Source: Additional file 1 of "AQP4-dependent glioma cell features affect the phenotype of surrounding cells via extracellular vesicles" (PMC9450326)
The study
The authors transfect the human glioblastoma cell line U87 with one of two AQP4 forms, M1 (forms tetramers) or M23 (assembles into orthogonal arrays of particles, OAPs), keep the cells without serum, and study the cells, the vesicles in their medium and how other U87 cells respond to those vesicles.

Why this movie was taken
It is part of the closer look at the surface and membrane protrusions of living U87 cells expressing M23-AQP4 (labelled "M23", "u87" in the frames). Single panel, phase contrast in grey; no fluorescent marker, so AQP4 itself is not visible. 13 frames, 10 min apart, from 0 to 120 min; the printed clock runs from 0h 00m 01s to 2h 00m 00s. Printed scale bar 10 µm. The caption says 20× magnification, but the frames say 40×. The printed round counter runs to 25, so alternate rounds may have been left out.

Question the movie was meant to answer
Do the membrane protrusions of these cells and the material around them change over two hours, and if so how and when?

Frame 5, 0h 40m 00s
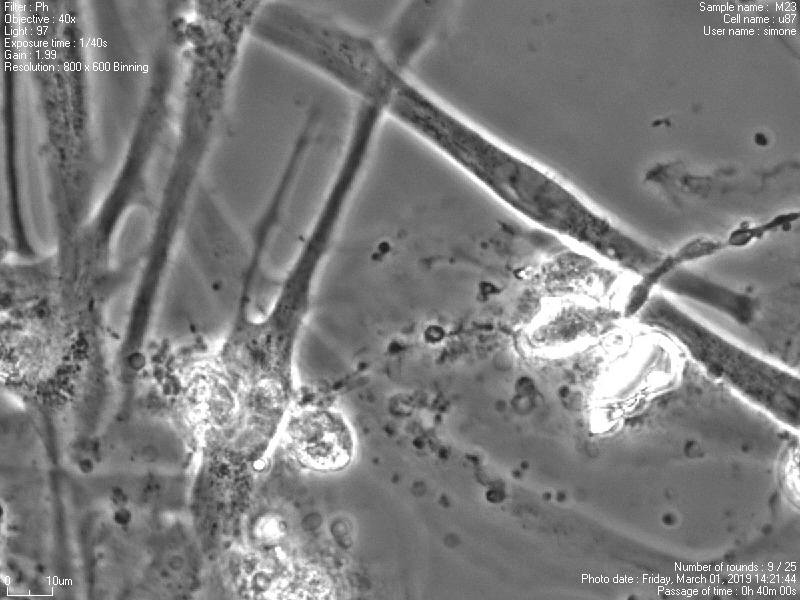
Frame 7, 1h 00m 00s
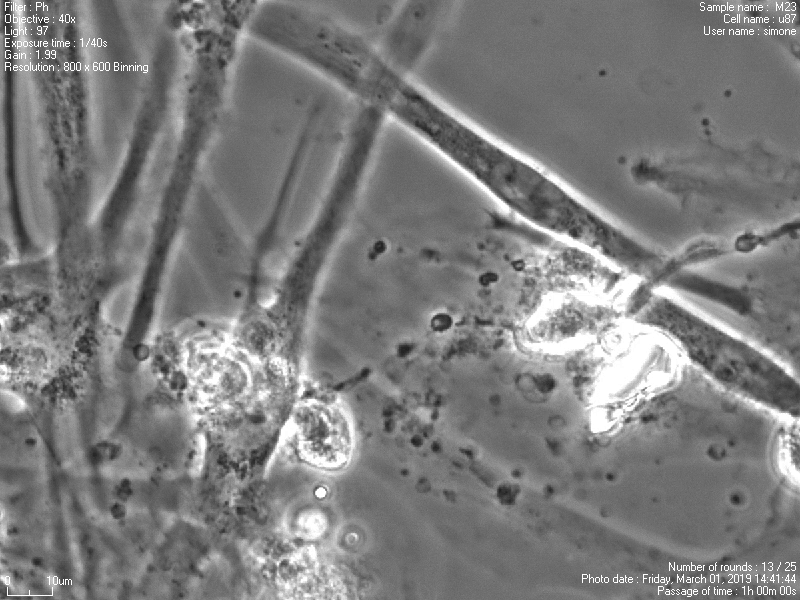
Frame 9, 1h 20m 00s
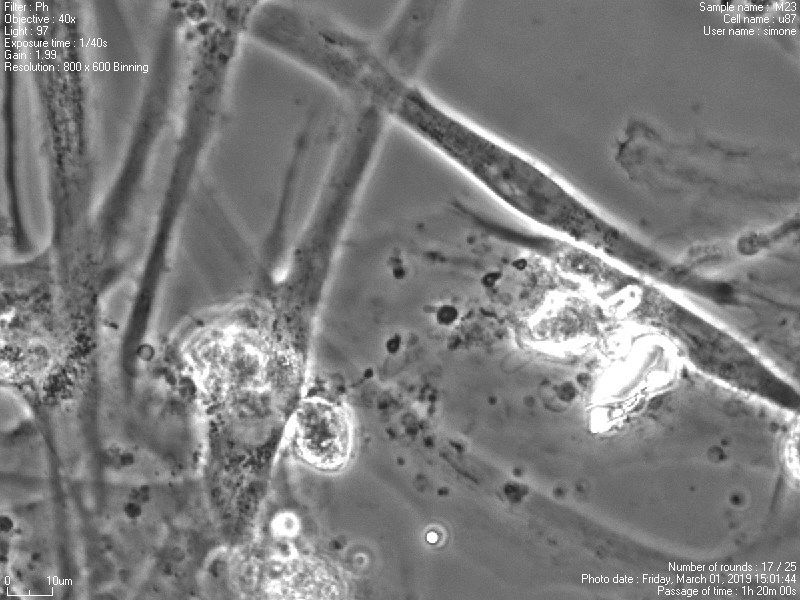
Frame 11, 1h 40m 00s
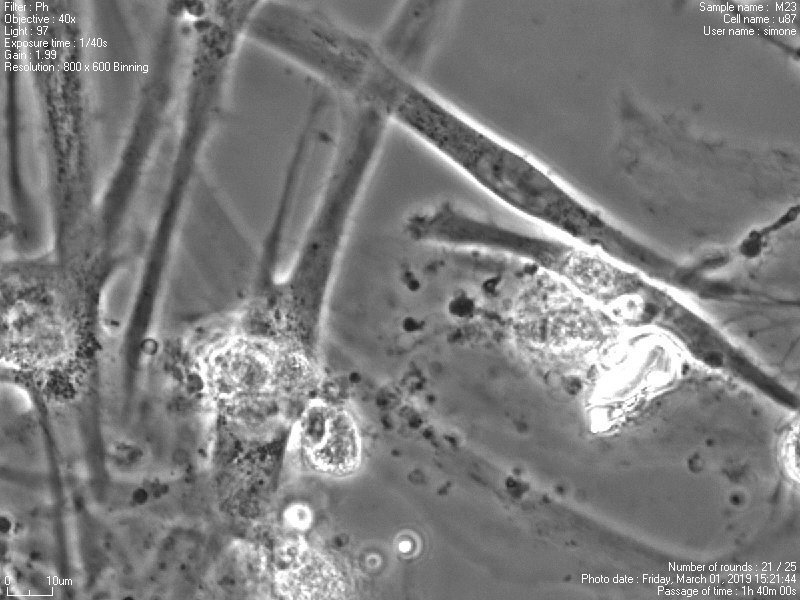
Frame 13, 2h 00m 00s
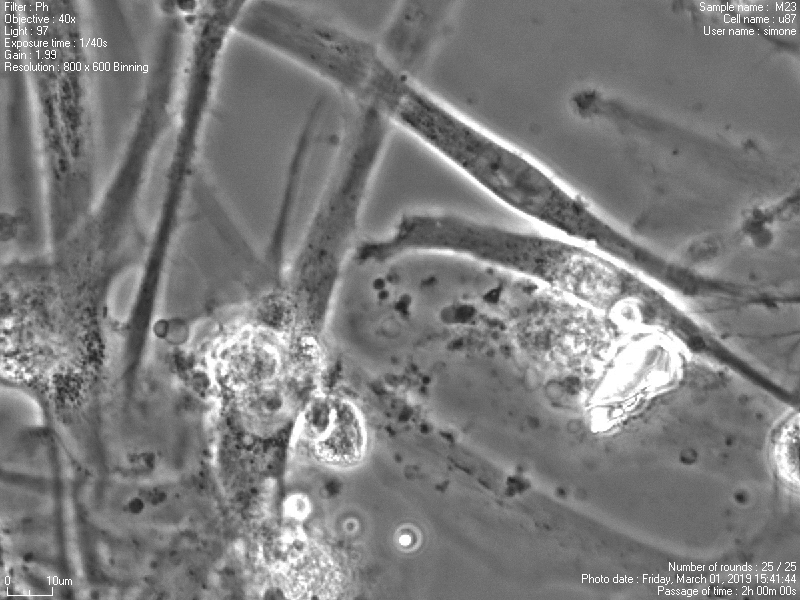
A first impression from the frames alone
The strand's two halves move apart in the same 10 minutes, as if a last thin tether broke under tension. Seen: between frames 9 and 10 the middle and main beads both shift about 3-4 µm (by eye) toward the clump in nearly the same direction. The terminal bead shifts about 4 µm the other way, toward the central cell. The nearby debris cloud and flank body barely move, so stage drift is unlikely. The middle and main beads follow different paths afterwards. Inference: an unresolved thread may still have joined the middle and main beads after frame 9, when the notes call the middle bead cut off. The opposite shifts would then be elastic recoil after a break nearer the central cell. Local flow acting on loose beads could also do this.

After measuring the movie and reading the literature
Broken bead strand: pieces part, snap unproven
In one 10-minute step all three followed beads of an already broken cell strand moved 3-5 micrometres, two one way and one the other, but one strand filmed this slowly cannot show whether a hidden stretched thread snapped.

The tests that would decide this finding cannot be run here: faster imaging, a membrane label, cutting a strand, or a second strand or movie. What follows is one strand, one interval and three beads.

U87 cells expressing M23-AQP4 put out beaded strands that fall apart into vesicles. The first reader saw beads on the two sides of a broken strand move oppositely in one 10-minute step, and proposed that a last unseen thread had snapped under tension.

The movement is real. Between frames 9 and 10, 3 of 3 followed beads moved at least 3 µm: main 3.4 and middle 4.5 µm toward the clump side, terminal 3.9 µm toward the central cell, of which 3.0 µm lies along the strand. Drift is excluded. The terminal bead is identified by being the only strong nearby candidate rather than by a firm template match. The step is largely special to the strand: only 2 of 16 other bodies moved that far, one of them probably mismatched.

Whether a thread snapped cannot be told. Against it, the terminal-middle thread is unmeasurable from frame 8 and the middle-main thread from frame 9. The middle bead moved 3.1 µm toward the central cell just before, when its thread to the main bead disappeared, and its distance from the main bead then varied between 10.3 and 14.0 µm. The large final gap partly undoes that earlier step, and detached beads later moved 3.3-3.7 µm. The main bead had been moving clumpward since frame 6.

For it, the left stump stayed at 6.4-7.0 µm in frames 5-9 and was 4.5 µm at frame 10, as a released stump would be. The obvious alternative, a pull by the changing clump, is weakened because the clump changed more in the next two intervals, when the main bead moved less. General flow is weakened by the 14 of 16 other bodies that moved less than 3 µm. I still favour separate shortening and shifting of pieces already broken apart, at about 65%, against about 20% for recoil from a hidden thread. Recoil normally takes far less than 10 minutes, so a snap and a slow movement would look alike at this sampling.

The paper shows this strand in Fig. 2d and reports its breakage; by eye the printed panels skip frame 10, and the passages read discuss no tension or recoil. Fragmenting beaded strands were described earlier in monocytes (PMC4490561). The solid part is thus already in print; the remaining part is one unexplained opposed step.

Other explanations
1. Recoil of both halves after a hidden thread broke (first reader), about 20%.
For: strand-specific opposed step, sudden left-stump shortening.
Against: threads on both sides of the middle bead are already unmeasurable; middle moved the wrong way at 8>9; middle-main distance varies. Tests it needs, which cannot be run here: images at seconds, a membrane dye, laser cutting of a strand. Recoil should take far less than 10 min (established knowledge), so a snap and a slow movement look the same here.

2. Pull by the clump or the advancing process on the main bead (a possible part of the best explanation, not exclusive of it).
For: main keeps a string toward the clump; adjacent matrix moved about 2 µm.
Against: clump remodelling is larger in the next two intervals, when main moved only 1.3 and 0.9 µm; the clump end of the string moved about 1 µm.

3. Flow or Brownian motion of loose beads, about 10%, mainly for the middle bead. A free micron-sized bead would diffuse many µm in 10 min (estimate), and a loose upper-left body moved 1.9-3.7 µm per frame in frames 5-12.
Against: 14 of 16 other bodies moved <3 µm.

4. Wrong identity of the terminal bead, about 5%.

5. Stage drift: excluded.

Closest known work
PMC9450326 (source, opened): the same strand; reports its fragmentation and vesicle release. Not reported: the opposed bead step and the left-stump shortening.

PMC4490561 (opened, passages): nearest other paper. Beaded apoptopodia of apoptotic monocytes fragment and release sections or single vesicles, "sheared off". Same kind of event, other cell type; no recoil in the passages read.

PMC8448080 (opened, passages): review; pearling of retraction fibres, and retraction fibres that break and release migrasomes. No recoil of a bead strand in the passages read.

PMC10718147 and PMC7018976 (abstracts only): breakage of retraction fibres with migrasomes; theory of beaded nanotubes and tension.

Left as new: only an unexplained opposed step in one strand. Searches on rupture, tension and recoil gave no direct match.

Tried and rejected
Registration of six boxes: no common drift; boxes with moving contents gave unstable shifts.
Template tracking of the terminal bead was unstable, so hand-seeded centroids were used.
First blob count (31% >=3 µm at 9>10) included several picks on the strand beads; replaced by the count without them, 2 of 16. This weakened my first reading of general bead wandering.
Clump remodelling as sole cause: not peaked at 9>10.
Thread contrast is noisy near halos in early frames, but finds visible threads in frames 1 and 8.

